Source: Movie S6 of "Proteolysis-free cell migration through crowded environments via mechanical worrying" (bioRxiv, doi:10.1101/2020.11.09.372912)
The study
The authors film rounded, blebbing melanoma cells in soft, dense collagen, and use drugs and light-controlled proteins to test how signalling, including PI3K, relates to the cells' surface blebs.

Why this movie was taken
It is a local optogenetic test of PI3K. An MV3 human melanoma cell carries Cry2-iSH2/CIBN-CAAX, a two-part system in which 488 nm light recruits a PI3K-binding domain to the membrane. GFP-AktPH (shown in grey) is a biosensor for PI3K products. The methods say cells in these experiments received a PI3K inhibitor just before photoactivation. A green circle marks where and when light was applied. Single panel, one confocal optical section. The printed clock runs from 0 to 3102.97 s (about 52 min). Scale bar 10 µm. The paper does not identify the line crossing the interior of the outline.

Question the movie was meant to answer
Does switching on PI3K in one region change the biosensor signal or the blebs, there or elsewhere on the cell?

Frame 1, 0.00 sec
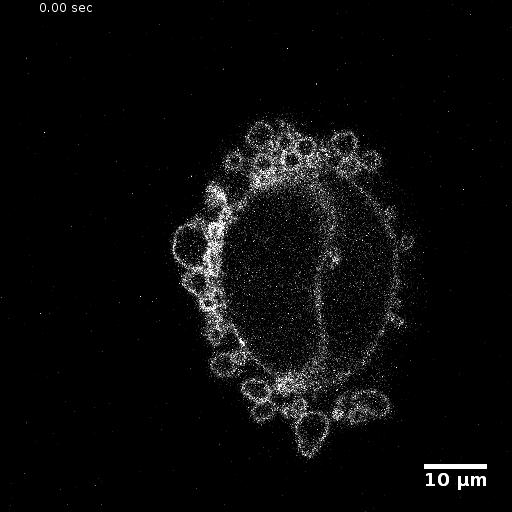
This MV3 melanoma cell is rounded and covers much of its surface in blebs, which form when cytoplasmic pressure, generated largely by actomyosin contraction, pushes out membrane that is weakly held by the cortex. In other blebbing cells, actin then rebuilds beneath the bulge and myosin pulls it back. PI3K makes PIP3 from PIP2 at the plasma membrane, and GFP-AktPH binds PIP3 and PI(3,4)P2, so its membrane enrichment reports PI3K products. Blue light will make Cry2 bind membrane-anchored CIBN, bringing iSH2 and the PI3K attached to it to the lit membrane. This tests whether local PI3K activity is enough to alter blebbing.

No light mark is present yet, so this is the baseline. The cell is already polarized: blebs up to about 6 µm wide crowd one flank and both ends, while the opposite flank carries only a few small ones. AktPH outlines the bleb membranes and is strongest along the crowded flank, so PI3K products may be enriched there, although stacked, folded membrane would also brighten it. If the inhibitor was given as described, some signal may be residual. The line crossing the interior could be a boundary between two cells or a membrane fold; this frame cannot decide.

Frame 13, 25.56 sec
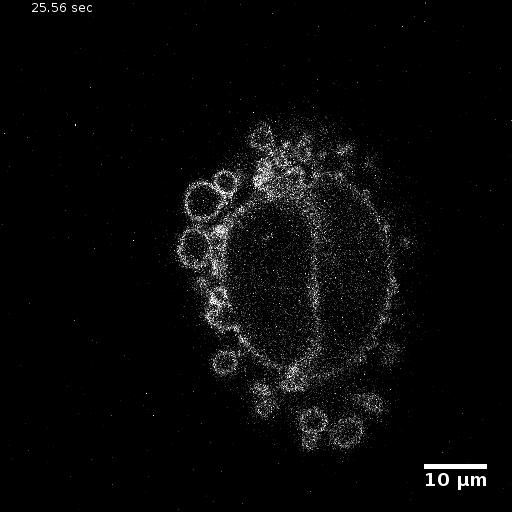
The cell keeps blebbing without light: no light mark has appeared, so these events set the spontaneous rate. On the crowded flank, a bleb about 6 µm wide inflates within the first 6.4 s where only a small bright bulge stood, then holds its size through 19 s. Such rapid growth fits pressure-driven expansion of membrane freed from the cortex; the pause may mark cortex rebuilding, though actin is not labelled. Another round bleb appears at the lower end between about 13 and 19 s. AktPH outlines the new flank bleb by 6.4 s, so its membrane carries probe early, but this cannot show whether PI3K products are made there or arrive with membrane flowing in.

In the last 6.4 s AktPH dims over much of the cell, blebs at both ends blur, and the knot on the interior line vanishes. This simultaneous change suggests that the cell or focus shifted, so it is weak evidence for PI3K product loss or bleb retraction, although an inhibitor effect remains possible.

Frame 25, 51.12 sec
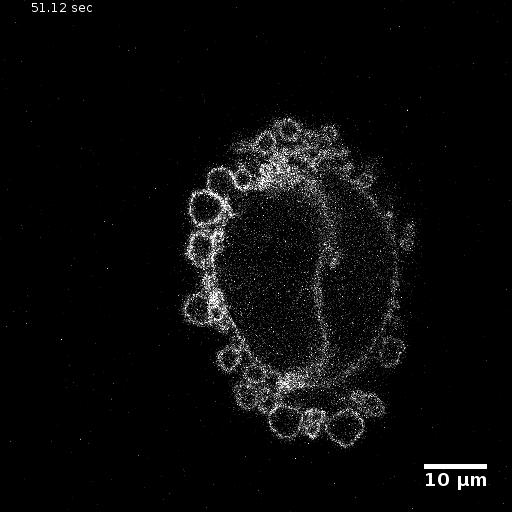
The cell is still blebbing spontaneously, with no light mark, and now shows both growth and retraction. On the crowded flank, a bleb buds from a bright membrane cluster by about 38 s and becomes a 4-5 µm sphere by 45 s; another rounds up at the lower end over similar seconds. Both then roughly hold their size. Meanwhile an older flank bleb narrows from about 5 to 4 µm between 32 and 51 s. Growth within seconds and slower shrinkage fit pressure-driven expansion followed by pulling from a rebuilt actomyosin cortex, though neither actin nor myosin is labelled.

The largest flank bleb also shrinks slightly while its AktPH rim sharpens. That could mean more PI3K product per membrane area, but membrane crumpling as the bleb shrinks would brighten it too.

AktPH signal, the end blebs and the interior knot all recover by 32 s, so the earlier dimming was probably a focus shift rather than inhibitor action. The flank asymmetry persists as baseline polarity.

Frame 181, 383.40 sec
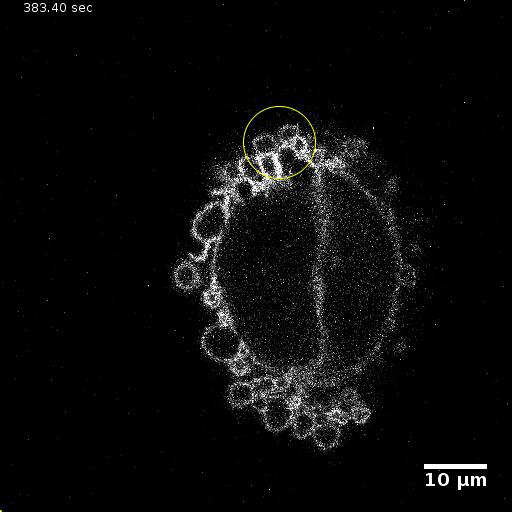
The cell enters the PI3K test between 249 and 256 s, when the light mark appears over its upper end, beside the crowded flank. By 350-383 s the brightest AktPH membrane there has risen about 20% above its pre-light level, strongest where 3-4 µm blebs touch, while the unlit flank does not brighten. AktPH inside both compartments also falls, by about 20% on the flank side and 10% beyond the line. In other cells, lit Cry2-iSH2 moves AktPH from cytoplasm to membrane (PMC3737352), so this paired change fits new PI3K lipids drawing in a shared probe pool. It is not proof: this end already had bright patches and brightened slightly before light, and touching membranes add signal.

Blebs within the mark are not yet clearly larger or more numerous. Unlit flank blebs turn over within about a minute: an elongated one, about 5 by 10 µm, appears by 243 s, before the light, and is a thick AktPH band by 320-326 s, probably crumpled membrane left by retraction. Another large bleb stands nearby from about 345 s. The opposite flank stays sparsely blebbed, so baseline polarity persists. No fall in membrane AktPH attributable to the inhibitor is evident. The interior line loses its knot and straightens, perhaps through slow movement or focus drift.

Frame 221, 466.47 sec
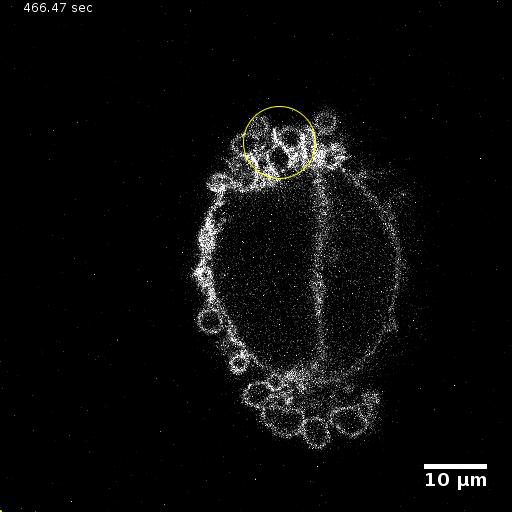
The unlit middle of the crowded flank pulls in its large blebs, while both ends keep blebbing. One flank bleb swells from about 4 to 5-7 µm across by 396 s, holds until about 409 s, then shrinks to a small bright knot by 454-466 s. Its upper neighbour collapses by 409 s. This fast growth, brief pause and slower collapse fit pressure-driven inflation followed by actomyosin retraction. The thick AktPH band left behind supports the earlier idea that crumpled membrane can brighten the signal without new PI3K product.

Under light, 3-4 µm blebs persist and rearrange, with AktPH still strongest along shared rims. Another bleb and a bright cluster appear just outside the mark, toward the sparse flank. Local PI3K may be sustaining blebbing here, perhaps drawing membrane or pressure from the flank. However, the unlit lower end also forms blebs of 4-6 µm, and flank blebs turned over before, so ordinary cycling could explain this shift.

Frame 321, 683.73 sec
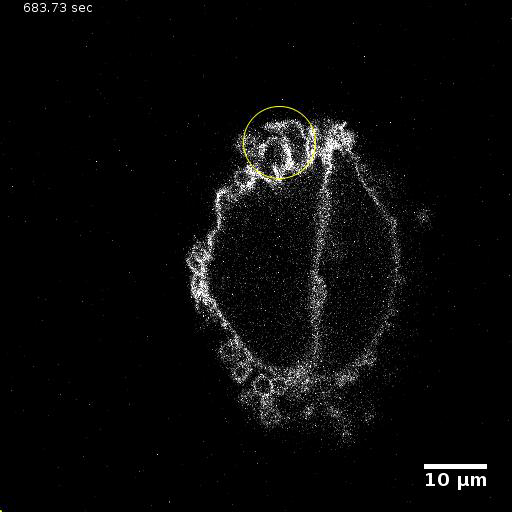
The unlit crowded flank goes through another burst of blebbing, now with its widest round bleb yet. By 505 s its upper part has inflated a bleb about 9 µm across beside one of 5-6 µm, and a lower neighbour follows by 537 s. The largest bleb opens widely into the cell body and by 575 s has merged into a smooth shoulder. This probably reflects cortex detaching over a wide patch, then re-forming and pulling it in. Smaller blebs follow, and by 684 s a thick, crumpled AktPH band remains. This burst weakens my earlier idea that lit PI3K was drawing pressure or membrane from the flank.

The lit end never goes quiet, and its blebs now reach 5-6 µm, larger than the 3-4 µm typical there before light. A bleb of about 6 µm also stands just outside the mark at 613-639 s, so enlargement is not confined to lit membrane. The brightest upper-end AktPH is about 25% above its pre-light level, while AktPH inside both compartments is down by more than a quarter, consistent with continued probe recruitment. The far lower end meanwhile loses its 4-6 µm blebs for smaller, fainter ones; it also blurs, so focus drift could exaggerate that contrast.

The interior line regains its knot and now meets the straightened sparse flank at a bright patch beside the light, compatible with either a cell boundary or a fold.

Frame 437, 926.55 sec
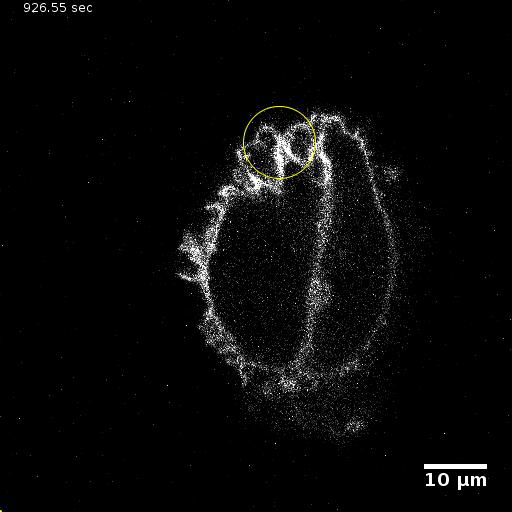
The surface beside the light, at the top of the formerly sparse side, keeps blebbing. A bleb of about 6 µm stands there by 722 s, and another of 7-8 µm by 805 s. The second opens into the compartment beyond the interior line, then settles into a broad dome by 843 s, probably as a new cortex forms beneath it. Activated Cry2 or PI3K lipids spreading from the lit membrane could promote this, but spontaneous blebbing could too. The line now reaches the surface beside these blebs, which favours a cell boundary or deep cleft. If it is a boundary, this activity may belong to a second cell.

The unlit flank still makes blebs of about 8 µm: one present by 716-722 s shrinks within about 40 s, and one present by 780 s flattens by 831-843 s. It ends with thin AktPH-bright projections, probably folded membrane or retraction fibres.

Under light, blebs of 4-6 µm keep rearranging, with AktPH brightest along shared walls. They are smaller than the largest flank blebs but larger than those at the same place before light: measured closed compartments there have a median width near 5 µm, against about 3 µm at baseline. This slow enlargement fits PI3K promoting bleb size, although fusion or packing of neighbouring blebs could also produce it. The lower end has almost no large blebs left in this section.

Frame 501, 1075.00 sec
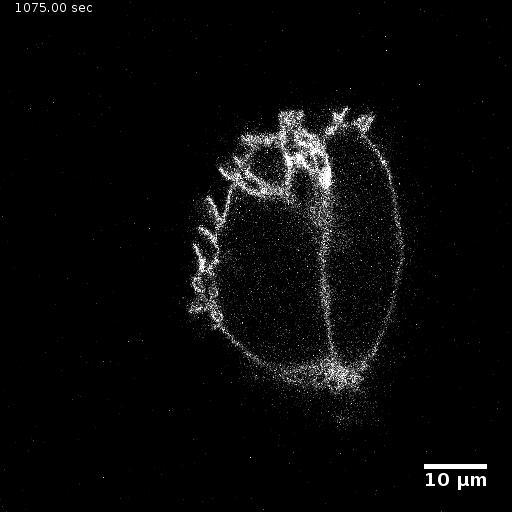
The lit and unlit membranes now behave differently: the flank goes through a full bleb cycle while the lit blebs hold almost still. On the unlit flank, a bleb about 6-7 µm wide stands by 952 s, spreads into a two-lobed bulge about 11-12 µm long by 971 s, settles into a shoulder by 997 s and is nearly flat by 1022 s. The cortex probably detached over a widening patch, then re-formed and contracted. Thin AktPH-marked folds remain.

Under light, two neighbouring blebs of about 5-6 µm keep much the same arrangement from 952 to 1042 s, with very bright shared walls. Sustained PI3K products could stabilise them, but packing against each other could also slow retraction. Upper-end membrane AktPH is now about a third above its pre-light level. AktPH inside the flank-side compartment has halved, while that beyond the line is down by about a fifth; such unequal loss fits two separate cells, though it does not prove it. The active site on the sparse side quiets to small projections, so that burst was brief.

The light mark disappears between 1061 and 1075 s. Within this single gap the interior line moves nearly 3 µm, the flank folds rearrange and the lower-end haze drops, so the cell or focal plane shifted. The altered shape of the formerly lit blebs is therefore not evidence of retraction, and their brightest walls change by less than 10%.

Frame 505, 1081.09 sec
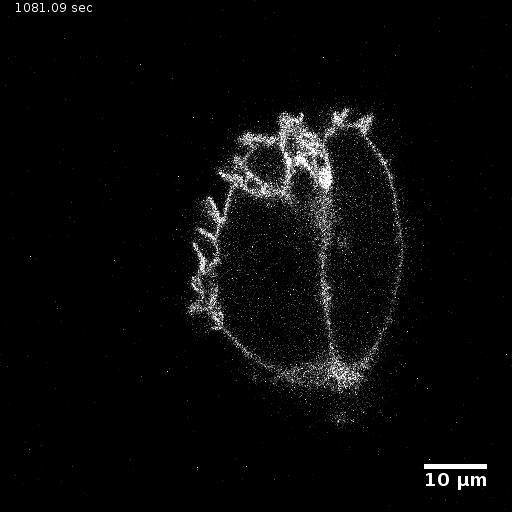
The cell barely changes over these 6 s: no new bleb inflates, although this is long enough for one to grow, so the unlit flank is in a brief lull after its last retraction. Its thin AktPH-marked projections persist, with the uppermost slightly thicker, as expected if folded membrane is slow to smooth out.

The formerly lit end keeps its bright AktPH walls and a rounded compartment about 5-6 µm across. With the light mark absent for at most 20 s, this persistence does not show that PI3K activity is unnecessary. In HEK cells carrying a similar switch, Cry2 returned to the cytoplasm with a half-time of about 5 minutes and the lipid signal took about 10 minutes to recover (PMC3737352). Imaging GFP with blue light could also keep some Cry2 active across the whole cell. AktPH inside both compartments is likewise still well below its pre-light level, as expected if the probe remains bound to membrane.

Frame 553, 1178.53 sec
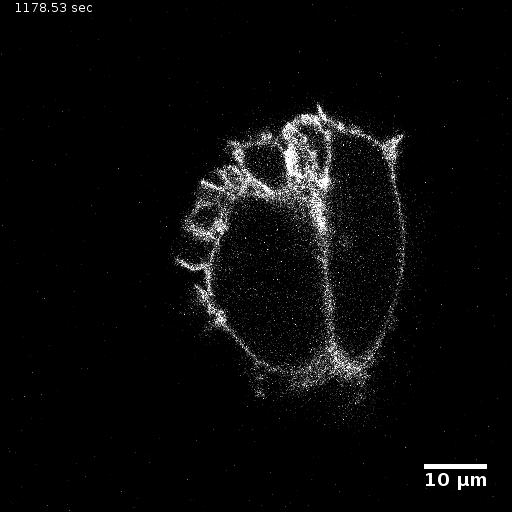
The unlit flank stays in its lull for most of this interval, then resumes blebbing on a smaller scale. Its AktPH-marked folds stand out as separate, outward-pointing projections, some 4-5 µm long by 1148 s. They are probably remnants of bleb walls or retraction fibres, although filopodia are possible without an actin label. By 1178 s, small blebs of about 4-5 µm fill the upper flank among these projections, suggesting that cortex-membrane attachment or pressure, rather than lack of membrane, had limited blebbing.

The formerly lit end keeps its rounded compartment, while the cluster beside it becomes a smooth-edged dome about 7 µm wide by 1178 s, with bright AktPH membrane inside. Upper-end AktPH is as bright as during light, over 100 s after the mark went off; lingering Cry2 activity, slow lipid breakdown and stacked membrane could all explain this.

Around 1112 s the section slips for about 12 s: the interior line turns S-shaped with its old knots, then straightens again, so part of its changing shape is a matter of focal plane. In that other plane AktPH inside both compartments is still well below its pre-light level and the lower end shows only part of its former blebs, so focus alone does not explain these losses.

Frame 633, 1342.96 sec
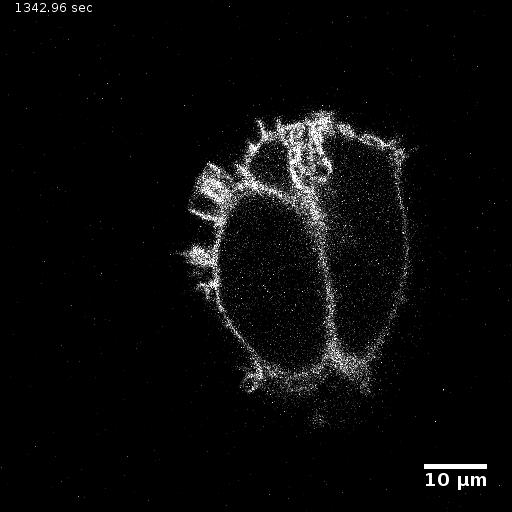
With the light mark still absent, the membrane in the formerly lit area keeps remodelling without inflating a large new bleb. The 7 µm dome holds its smooth edge until about 1203 s, then gives way to short outer projections and, by 1288-1312 s, 3-4 µm rings packed deep beside the interior line. By 1343 s these have become a narrow stack of AktPH-marked folds, probably small blebs and retracted membrane confined in a cleft. Its continuity with the line further favours a boundary between two cells. Upper-end AktPH has not measurably declined about 4.5 minutes after light-off, and AktPH inside the compartments has barely recovered. Slow Cry2 release and lipid breakdown would explain both, though membrane packing also keeps the walls bright.

The adjoining rounded compartment persists, far outlasting flank blebs, so it may be a stable lobe rather than a cycling bleb.

The flank's renewed blebbing is brief: a 6 µm bleb at 1203 s has collapsed by 1233 s. Small blebs and folds follow, leaving crumpled, AktPH-bright tufts separated by smooth membrane.

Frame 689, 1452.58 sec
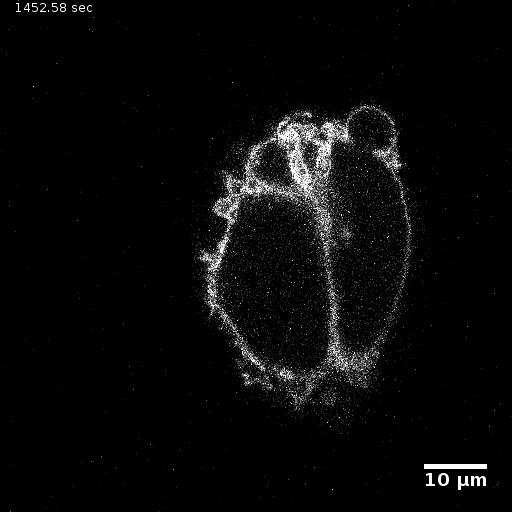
The compartment beyond the interior line resumes large-scale blebbing as the crowded flank smooths out. Its angular outer corner, well away from the former light mark, rounds by about 1416-1434 s, and small AktPH-marked folds gather there. Then, within the last 18 s, a bleb about 8 µm wide inflates, open to the cytoplasm at its base. Rising pressure or local loss of cortex attachment could drive this, and the folds may have supplied membrane. Its thin, relatively dim AktPH rim suggests that a large bleb can form without strong local enrichment of PI3K products, although residual activity could contribute.

On the flank, the long tufts shorten and the surface between them smooths, probably as retracted membrane is reabsorbed; only blebs of about 3-4 µm appear near its top.

The folds beside the line tighten into two thick, bright walls flanking a gap, still without the light mark. Upper-end AktPH remains at its light-period level more than 6 minutes after light-off. Lingering PI3K lipids could maintain it, but tight membrane packing adds to the brightness of these walls.

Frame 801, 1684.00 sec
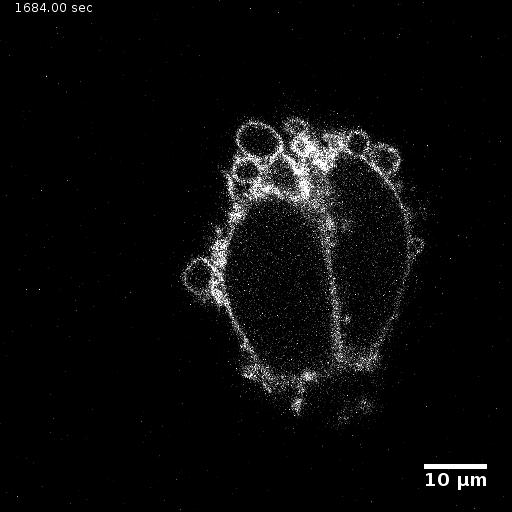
The cell goes from isolated bleb cycles to blebbing at many sites at once, although the light mark has been off for about 10 minutes. The 8 µm bleb beyond the interior line has collapsed by 1495 s into a thick AktPH band, which thins by 1532 s, as expected if crumpled membrane is smoothed or reabsorbed. On the upper crowded flank, blebs of about 6 µm at 1532 and 1605 s each give way to bright folds within about 37 s, so this patch may repeatedly lose and rebuild its cortex attachment.

By 1684 s, blebs of about 4-7 µm stand around the formerly lit end, on the flank and beyond the line. Such widespread activity probably reflects higher pressure or weaker attachment, and argues against blebbing needing ongoing local illumination, though residual Cry2 activity remains possible.

The long-lived rounded compartment narrows and becomes angular beneath new blebs, so my "stable lobe" is still remodelling. The two cleft walls compact into a bright cluster, again consistent with membrane packing.

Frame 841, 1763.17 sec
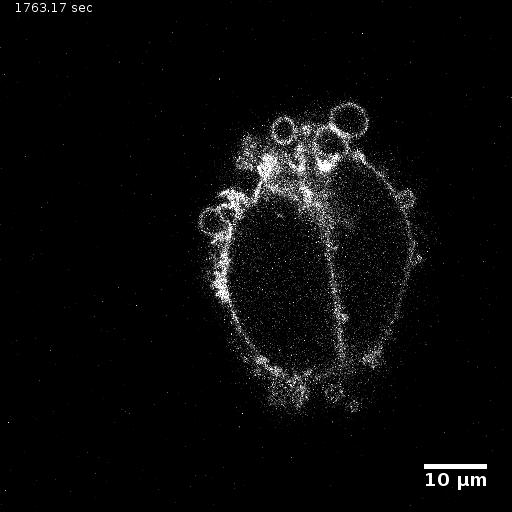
The burst resolves into staggered local cycles: older blebs retract while younger ones inflate nearby. The 7 µm bleb beside the formerly lit end holds until about 1696 s, then shrinks to a bright AktPH knot by 1751 s. The mid-flank bleb collapses by 1720 s into a thick band, and those beyond the interior line disappear over similar seconds. This mixture weakens my earlier suggestion of a general pressure rise and favours local differences in cortex attachment and contraction.

In the last 12 s, a 6 µm bleb appears directly outside an older one near the top of the line, and a 4-5 µm bleb appears against a shrinking neighbour on the upper flank. The older blebs may be pushing cytoplasm into adjoining, weakly supported membrane, although independent blebs touching in this section would look similar.

With the light mark still absent, the new AktPH rims are thin and dimmer than the retracted folds, again consistent with membrane packing and with blebs forming without strong local PI3K product enrichment.

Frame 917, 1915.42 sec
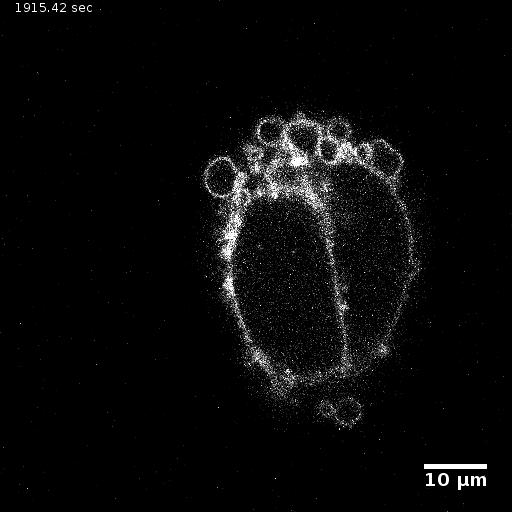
Both sides of the interior line complete a wave of retraction and then bleb again, crowding the formerly lit end and its shoulders while the middle of the flank goes quiet. By 1787-1812 s, blebs of about 6 µm stand on the shoulder beyond the line and on the upper flank. Both collapse by 1842 s, the flank one leaving bright AktPH folds and a thin projection. After a phase of mostly 3-4 µm blebs, 5-6 µm blebs stand near both sites by 1915 s. This recurrence suggests patches where cortex attachment fails repeatedly, though this is a guess without a cortex label.

The outer bleb near the line does not enlarge as its older neighbour shrinks, so my cytoplasm-transfer idea gains no support.

The formerly lit end starts to change character: its large, long-lived compartments are replaced by many small round blebs, its brightest AktPH membrane drops by roughly a tenth, and AktPH inside both compartments continues to climb. This fits slow loss of PI3K lipids and release of probe, 12-14 minutes after light-off, although unstacking of the folds would also dim the membrane.

A 4 µm bleb also appears at the lower end. The line still runs to the lower surface and arches over the flank-side compartment, favouring two cells.

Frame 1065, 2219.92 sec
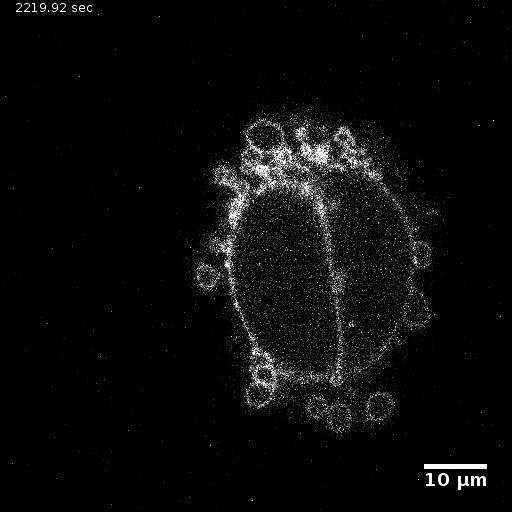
Blebbing spreads around the cell margin, reviving the far lower end and reaching the sparse side, while the formerly lit end stays crowded. At the lower end, a bleb of about 6 µm at 1970 s is followed by neighbouring 5-7 µm blebs at 2019 s, then mostly 3-5 µm blebs through 2220 s. The middle of the crowded flank has little more than small bumps until a 4 µm bleb stands there at 2220 s, when blebs of 3-5 µm also mark the sparse side. Cortex attachment is probably failing at more sites, though higher pressure is possible.

The revival accompanies a slow return of AktPH inside both compartments to roughly 80-90% of its pre-light level, as the light mark has been off for nearly 20 minutes. The probe is probably leaving membrane as PI3K lipids are broken down. Because this happens during continued GFP imaging, the imaging light alone does not hold Cry2 fully active. The lower end may therefore be recovering from an effect of the light, although a return of that region to the focal plane would look similar. AktPH remains dim on the new lower and sparse-side rims but bright where upper blebs pack together, so strong local PI3K product enrichment seems unnecessary for blebbing.

Beyond the line, the compartment's top peaks at 2116 s and rounds by 2165 s, suggesting a broad bulge reabsorbed by a rebuilt cortex.

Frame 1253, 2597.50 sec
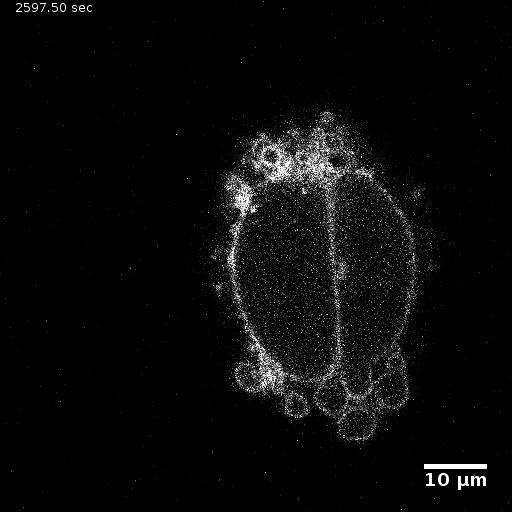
Blebbing concentrates at the two ends while both sides quiet down. The flank's 4 µm bleb is gone by 2281 s, and by 2598 s its middle has only small bumps; the sparse side makes a few blebs until about 2470 s, then smooths. Cortex attachment has probably recovered along the sides. The upper flank shoulder instead repeats its cycle: a 5-6 µm bleb at 2409 s leaves a bright AktPH knot by 2470 s, and another bleb at 2537 s does likewise by 2598 s. The first has a bright rim while inflated, so dim rims are not universal and folding cannot explain all bright signal.

With the light mark still absent, the formerly lit end holds mostly 2-4 µm blebs in bright AktPH membrane, while dimmer 4-6 µm blebs crowd the lower end. Beyond the line, the compartment extends a tongue between them, as the flank-side compartment closes in a smooth curve continuous with the line, strengthening the two-cell reading.

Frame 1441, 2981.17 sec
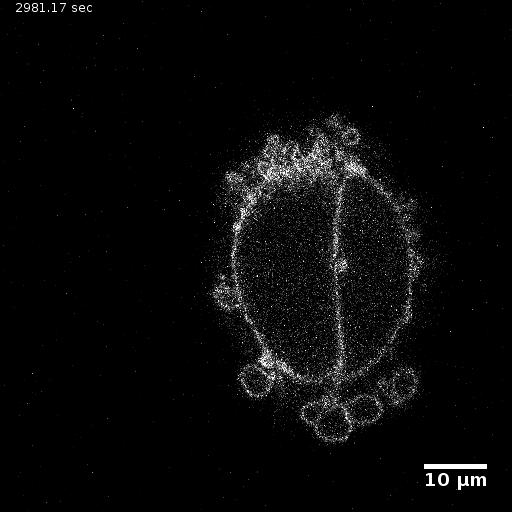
Both sides start blebbing again, though with smaller blebs, so the recovery of cortex attachment I suggested along them was short-lived. The sparse side forms a 4-5 µm bleb by 2664 s that is gone by 2725 s, then mostly small bumps. On the flank's middle, a row of roughly 3 µm blebs stands at 2792 s, leaves bright AktPH bumps by 2853 s and has largely smoothed by 2920 s; a 4 µm bleb stands lower down at 2981 s. Local patches of weak attachment probably open and heal in turn.

Beyond the line, the tongue withdraws by 2725 s, so it was a transient protrusion. The lower end keeps producing 4-6 µm blebs with dim rims, while the formerly lit end holds smaller ones.

About 32 minutes after light-off, AktPH at that end has faded steadily over several minutes to within about 5% of its pre-light level, while AktPH inside both compartments has fully recovered. The opposite changes fit loss of PI3K lipids and release of the probe; a brief focus slip near 2646 s reverses within seconds and is not this trend, although slow drift could add to it. The flank's membrane is now only slightly brighter than the sparse side's, so the starting asymmetry has weakened. The line now curves into the far compartment's upper margin, again favouring two adjoining cells.

